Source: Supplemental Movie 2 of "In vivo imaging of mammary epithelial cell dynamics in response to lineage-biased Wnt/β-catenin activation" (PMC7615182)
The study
The authors implant an imaging window over the fourth mammary gland of living, anaesthetised pubertal mice and use multiphoton microscopy to follow genetically labelled luminal or basal epithelial cells, with or without stabilised β-catenin.

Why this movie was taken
It is a short time-lapse of a control (N1Cre/Tom) mouse with normal β-catenin, for comparison with mutant glands. Tamoxifen switches Notch1-expressing luminal cells and their progeny from membrane tdTomato to membrane GFP. Green: GFP+ luminal cells. Red: membrane tdTomato in non-recombined epithelial cells. Cyan: collagen, seen by second harmonic generation. Single panel showing a mammary end bud. The clock is in h:min, from 00:00 to 06:00, with 13 frames, one every 30 min. Stacks were taken with 2 µm z-steps and registered; whether the frames are single planes or projections is not stated. No scale bar is shown.

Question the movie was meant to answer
How do labelled luminal cells in a normal end bud behave over several hours, in shape, position and relation to their surroundings?

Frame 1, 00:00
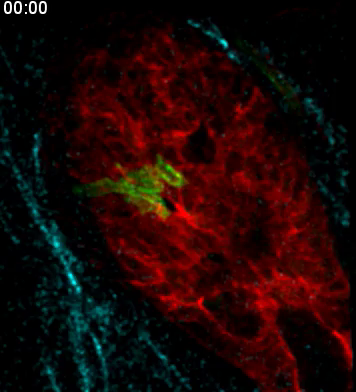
A terminal end bud is the growing tip of a pubertal mammary duct. From other work, an outer cap/basal layer encloses several layers of loosely adherent luminal body cells, and matrix is light at the leading tip but becomes a complex meshwork at the neck [PMC5488158]. Proliferation and cell rearrangement push the bud into the fat pad, while cells behind it polarise around a lumen to form the duct. This bud fits that plan: tdTomato membranes fill a thick, multilayered bulb, and a large dark cavity, probably the ductal lumen, opens at its narrower trailing end. Smaller gaps within the cell mass could be microlumens. Collagen fibres run along both flanks but are scarce ahead of the rounded tip, consistent with a stiffer sheath around the sides.

Cre has marked only a few Notch1-lineage luminal cells, so their membrane GFP reveals shapes that the crowded tdTomato membranes hide. They form one tight, irregular cluster, perhaps a clone. It has a tapering extension that reaches the bud's edge, two short, thin spikes pointing toward the bud tip, and a lobed inner end beside a small gap. Mixed GFP and tdTomato signal may mean residual tdTomato or overlap with neighbours. A faint GFP streak beside the collagen lies outside the epithelium and may be a stromal or vascular cell.

With normal β-catenin, the movie tests whether these cells hold their shapes and neighbours or rearrange; one frame cannot show motion.

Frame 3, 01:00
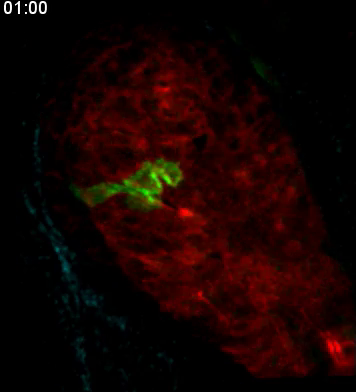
The labelled luminal cells stay together and keep their place in the bud over this hour, but change their outlines. None visibly leaves the group, and its inner end still borders the same small gap, probably a microlumen. The two tipward spikes do not last: the one nearer the bud's edge is only a faint smear at 00:30 and is gone by 01:00, and the inner one shrinks to a slight bump. The arm toward the bud's edge broadens over successive frames into a wedge-shaped end, so it now looks more like an elongated cell with a wide outer part than a fine protrusion. The inner cells show more rounded, folded outlines. Local contacts and cortical tension probably remodel while adhesion holds the group together, as expected for loosely packed body cells; a tilted view of the same cells could contribute, and thin spikes would be the first features to slip out of view.

The larger gap near the cluster narrows and the trailing cavity largely fills with tdTomato signal. I would not call this lumen closure: collagen and membrane signals also fade, so a shift in imaging depth is more likely. The bud shows no clear advance.

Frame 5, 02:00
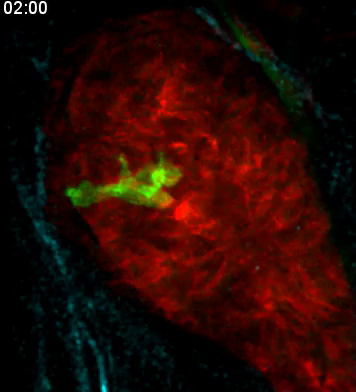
The labelled luminal cells again bear two thin GFP-positive processes toward the bud tip, while the group stays anchored in the same place. Both are visible at 01:30, close to where similar spikes stood at 00:00, and both persist to 02:00. The one nearer the bud's edge lengthens as it runs between tdTomato cells; the inner one crowns a rounded cell. The processes may be actin-driven protrusions that withdraw and re-form in gaps between loosely adherent body cells, or tapering cell ends drawn out as neighbours shift. Their presence at 00:00, loss by 01:00 and return at 01:30 would also fit stable processes that drifted out of the imaged depth and back, so I cannot call them new.

The wedge-shaped outer end rounds into a knob by 02:00. It stops at the inner side of a faint tdTomato rim, probably the basal/cap layer, as expected for a luminal cell.

Collagen, the flanking GFP streak and the tdTomato membranes all brighten together, so the apparently larger bud probably reflects a different depth or thicker projection rather than growth. The streak runs along the collagen, supporting a stromal or vascular identity.

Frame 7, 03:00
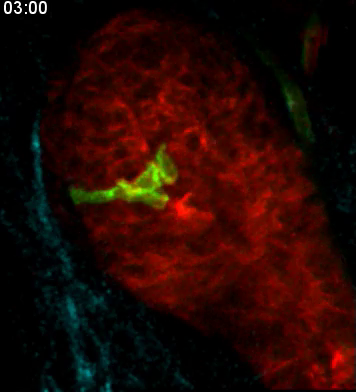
The labelled luminal cells keep reshaping without breaking contact, and their two processes now meet different fates. The one nearer the bud's edge has shortened by 02:30 and is only a low bump by 03:00, as expected if an actin-based protrusion retracts. The inner one widens at its base until it is the pointed end of a teardrop-shaped cell, and that point moves toward the bud tip in both half-hour steps. It was therefore probably the tapering end of a whole cell, elongating or turning into view.

The cluster's inner end also becomes more clearly forked, with tdTomato signal between its arms, so labelled cells may be shifting around unlabelled neighbours. The outer knob slims into a blunt arm that still reaches the bud's edge. A bright tdTomato cell just beyond the fork changes from compact to branched, so unlabelled cells appear to remodel too. Fading collagen on one flank and a second elongated GFP structure outside the bud signal another depth change, which could exaggerate these shapes. No cell clearly leaves or divides.

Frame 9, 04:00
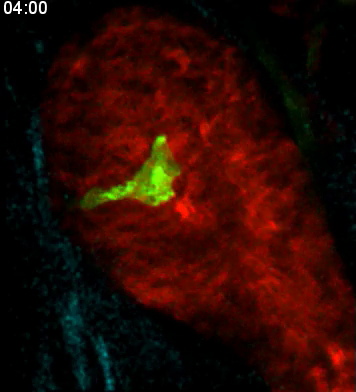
The labelled luminal cells draw together into a more compact inner group and extend toward the bud tip. The fork at the inner end narrows to a ragged notch by 03:30 and is mostly filled with GFP membrane by 04:00, so the cells have probably tightened their contacts or slid over one another. The fork now looks like a passing arrangement rather than the start of lasting separation around unlabelled cells.

The teardrop-shaped cell stays aimed at the bud tip, and its point lengthens further and ends in a small knob. It has moved the same way in every half-hour step since 02:00, by about a tenth of the bud's width in all, and such a steady course fits a slowly extending front better than random changes of view. The arm toward the basal side dims along its outer part at 03:30 and tilts. By 04:00 its bright part stops short and continues into a dimmer, rounded end that still lies close to the bud's edge, so it may be starting to draw in or slipping out of view. The branched tdTomato cell becomes compact again but stays beside the group.

The flanking GFP streak dims as the cluster brightens, so a depth change may merge overlapping cells. No cell clearly leaves or divides, and the bud shows no clear advance.

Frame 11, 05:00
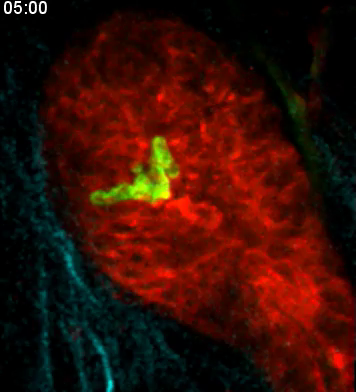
The labelled luminal cells reorganise in the first half hour, and the arm toward the basal side leaves the bud's edge. By 04:30 the compact group resolves into a blunt column toward the bud tip and a shorter, round-ended arm whose outer end now lies visibly inside the tdTomato border, with small rounded lobes on either flank of the column. An outer luminal cell may be releasing or moving its peripheral contact. The bright tdTomato neighbour also gains a curved, loop-like outline. Tissue patterns throughout the bud and the flanking collagen change at the same step, so a different optical depth could explain part of this.

From 04:30 to 05:00 nothing measurable moves. The match extends beyond the GFP contours to individual tdTomato membranes across the bud and to fine collagen speckle outside it, all of which change at every earlier half-hour step; mainly brightness differs. A living bud is unlikely to freeze everywhere at once, so the two views were probably recorded almost together, or from the same stack, and this pair cannot show how slowly the cells rearrange. The firmer finding is cohesion: the labelled cells remain one group in the same region, with no clear division, departure or bud advance.

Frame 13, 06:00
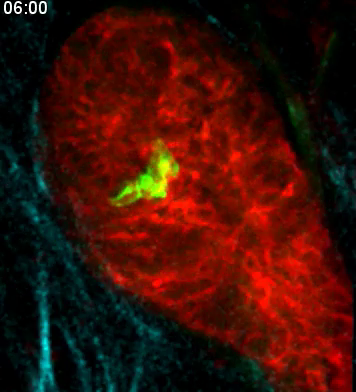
The labelled luminal cells end the movie as one cohesive group deep in the bud, still changing outline. The arm toward the basal side shortens in both half-hour steps while the inner part of the cluster stays put, so the group's span across the bud falls by nearly a quarter in this hour and its outer end lies farther from the bud's edge. The cell there may be drawing inward. By 06:00 GFP outlines a narrow, darker interior in the arm, which suggests an elongated cell body rather than a fine protrusion. The blunt column aimed at the bud tip tapers and dims at its end; the rounded lobe on its inner flank persists, while the small lobe on the arm side is no longer separate by 05:30.

Depth limits this reading: the bright tdTomato neighbour remains at 05:30 but gives way to a mesh of membranes by 06:00, as the collagen pattern changes and a dark gap appears near the tip. I would not call these cell loss or lumen opening.

Over six hours, these normal luminal cells probably turn as a group, from lying across the bud and reaching its edge to a shorter, more tipward shape, without clear division, dispersal or bud advance. Adhesion probably keeps them together, though one small cluster cannot establish how all luminal cells behave.

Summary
A terminal end bud grows a mammary duct by combining cell division with rearrangement of loosely adherent luminal cells inside a cap/basal layer; this is known from other work [PMC5488158]. Here Notch1-lineage labelling, which marks luminal cells after birth [PMC4331521], picks out one small group, perhaps a clone, among crowded tdTomato cells, with collagen along the bud's flanks.

At 00:00 the group lies across the bud, sends an arm to the bud's edge and bears two short tipward spikes. The spikes are lost from view by 01:00 and seen again at 01:30–02:00. By 03:00 one is a low bump; the other is the point of a teardrop-shaped cell that extends toward the tip until 04:00, by about a tenth of the bud's width. The forked inner end fills by 04:00. From 04:30 the arm no longer reaches the edge, and it shortens through 06:00. The group's span across the bud is then about 40% less than at 02:00, and its long axis has turned roughly 30° toward the tip. It never visibly disperses. Changes in collagen, cavity and tissue pattern suggest depth shifts, so these remain probable cell movements. The views at 04:30 and 05:00 are nearly identical in every signal and probably do not represent two independent times.

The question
The movie answers partly. Position is the clearest result: the labelled cells remain one group in the same region of the bud from 00:00 to 06:00. Shape changes by two gradual trends, tipward extension (02:00–04:00) and withdrawal of the basal-directed arm (most clearly 04:00–06:00). Their steady direction favours real reshaping over random changes of view, but a slow drift in depth or tilt could imitate it. The 04:30–05:00 pair says nothing about speed.

Relations to surroundings are less certain. The tdTomato pattern changes step by step until little of the original remains, which could be neighbours moving past or a depth drift. In other live imaging, end-bud cells move without a preferred direction and exchange positions within 8 h, while duct cells stay static [PMC8217050]. A longer control movie from this study shows a labelled patch becoming separate cells over days, so six hours of cohesion need not mean permanent attachment. I see no clear division, departure or bud advance, and flanking collagen does not sweep backward past the bud. Ducts elsewhere advance about 0.54 mm per day on average [PMC4845990], but without a scale bar I cannot compare rates. One cluster cannot represent all luminal cells or show the effect of β-catenin without mutant movies.

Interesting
1. The group's arm ends at or near the bud's edge through 04:00, then lies deeper by 04:30–06:00. A luminal cell may lose or shift an outer contact. Confidence is low to moderate, because tilt could shorten it. Segmenting the full z-stacks, with a keratin-14 reporter marking basal/cap cells, would test this.

2. A bright tdTomato cell, or small group of cells, beside the cluster is present from the first hour, compact at 02:00, branched at 03:00 and looped at 04:30–05:00. It could be an epithelial cell with folded membranes or a macrophage, since macrophages occur within the body-cell layer and clear apoptotic cells there [PMC5488158]. Confidence is low. A macrophage reporter such as Csf1r-GFP, in a spectrally compatible mouse, would distinguish these.

3. Elongated GFP-positive structures lie outside the bud beside collagen; a second one, seen from about 03:00, slants toward the first like a branch. Similar tube-like structures with paired walls lie outside the bud in the longer control movie. Notch1 acts in endothelium elsewhere [PMC2828996], so these are probably recombined vessels. Confidence is high for a stromal location, moderate for identity. Injected fluorescent dextran and CD31 staining would test it.

